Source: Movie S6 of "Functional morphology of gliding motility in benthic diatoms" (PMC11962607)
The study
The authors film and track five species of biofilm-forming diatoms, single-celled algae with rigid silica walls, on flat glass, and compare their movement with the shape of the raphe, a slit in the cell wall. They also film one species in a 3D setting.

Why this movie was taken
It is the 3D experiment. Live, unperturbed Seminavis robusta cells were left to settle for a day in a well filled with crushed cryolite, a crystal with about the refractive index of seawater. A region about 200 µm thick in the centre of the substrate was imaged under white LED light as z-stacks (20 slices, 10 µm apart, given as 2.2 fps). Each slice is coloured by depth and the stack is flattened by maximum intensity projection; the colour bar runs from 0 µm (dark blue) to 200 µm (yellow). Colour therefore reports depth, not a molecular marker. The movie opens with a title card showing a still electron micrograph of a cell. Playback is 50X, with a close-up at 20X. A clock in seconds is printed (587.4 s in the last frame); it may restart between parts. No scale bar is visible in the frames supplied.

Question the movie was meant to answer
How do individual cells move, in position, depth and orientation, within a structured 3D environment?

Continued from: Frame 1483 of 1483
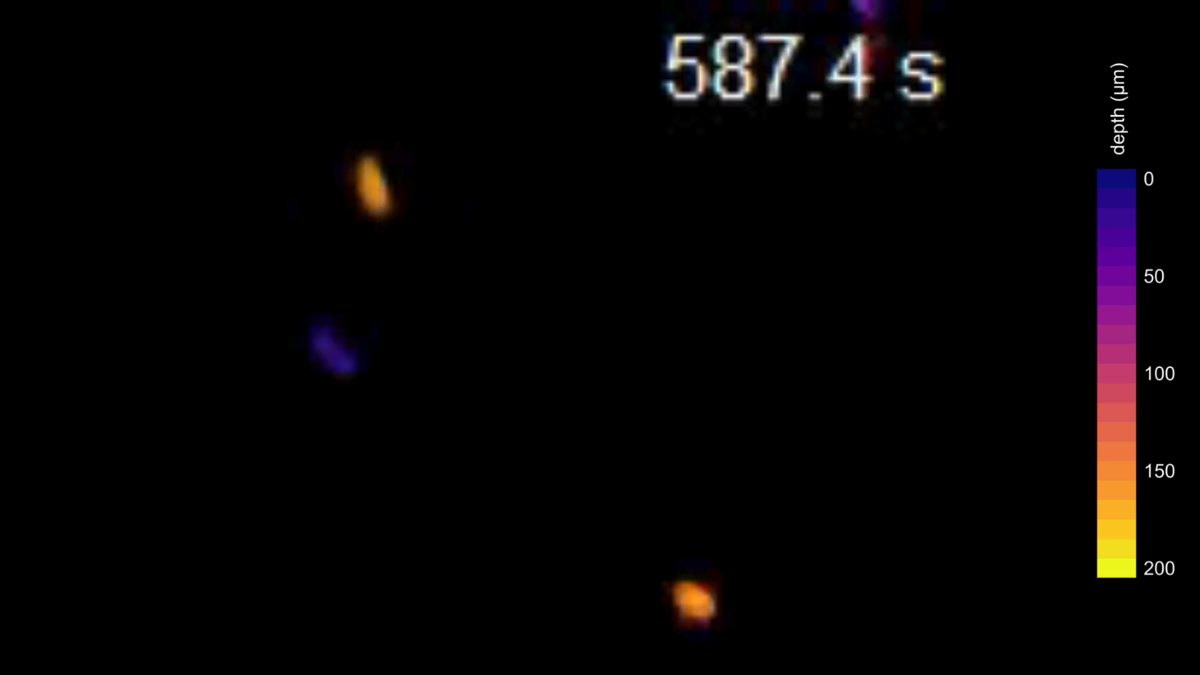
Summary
*Seminavis robusta* is encased in rigid silica. In raphid diatoms generally, mucilage strands secreted through the raphe grip the substrate and an actomyosin system probably pulls on them [PMC13056149]; none of this machinery is visible here. Among index-matched cryolite grains, cells were spread across nearly the whole 200 µm depth and glided independently. Travelling cells mostly moved at 0.5–2.5 µm/s in projection, with bursts of 3–4 µm/s. Fixed neighbours and opposite headings argue against drift.

At any time about 30–36 profiles belonged to travellers and about 27 kept their place for most or all of 22 minutes. The close-up replays the first 587 s of the same recording around one of these fixed cells, near 20 µm. In it, one glider climbed from about 155 to 45 µm (38–73 s), another dived from about 25 to 190 µm (132–189 s), both near 3 µm/s in depth, and a third climbed from about 115 to 45 µm (273–310 s). Their profiles were compact during part of these moves, as a steeply pitched rigid cell would look.

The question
The movie answers much of it. Cells glide largely along their long axes, turn, reverse, pause and restart independently (frames 145–163, 721–739, 832–1483). With a stack every 2.2 s, the main climbs and dives can be followed from stack to stack (frames 832–1483); they show no consistent upward or downward bias among the few cells in the close-up. Depth steps are 10 µm, and identities can be exchanged where cells overlap, as near 350–368 s. Pitch is inferred from shortened profiles and never measured directly. Because the grains are invisible, the movie cannot show which surfaces guide the cells or cause their turns.

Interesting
1. Gliders and long-term stationary cells coexist (frames 163–739; the close-up resident). Gliders can also park for about 90 s and leave (frames 958–1042), so stopping alone does not mean death. Fixed cells may be wedged, firmly attached, inactive or dead. The coexistence is near certain, its cause unknown. A viability stain, longer imaging and an actin inhibitor on the gliders would help separate these.

2. Climbs and dives reach similar speeds, near 3 µm/s (frames 859–898 and 967–1030). That favours traction on steep faces over sinking, which could help in only one direction. Confidence is moderate, as few cells were followed and gravity's direction is not marked. Comparing an actin inhibitor with untreated cells, and labelling the grain surfaces, would test it.

3. Similar-depth visitors touched or overlapped one fixed mid-depth cell, once for about two minutes (frames 262–316) and again by 871 s, then not between about 884 and 1280 s. They could follow shared surfaces or old mucilage trails, or meet by chance. Confidence is low. Labelling mucilage and grain surfaces, and comparing visits with randomised tracks, would test this.

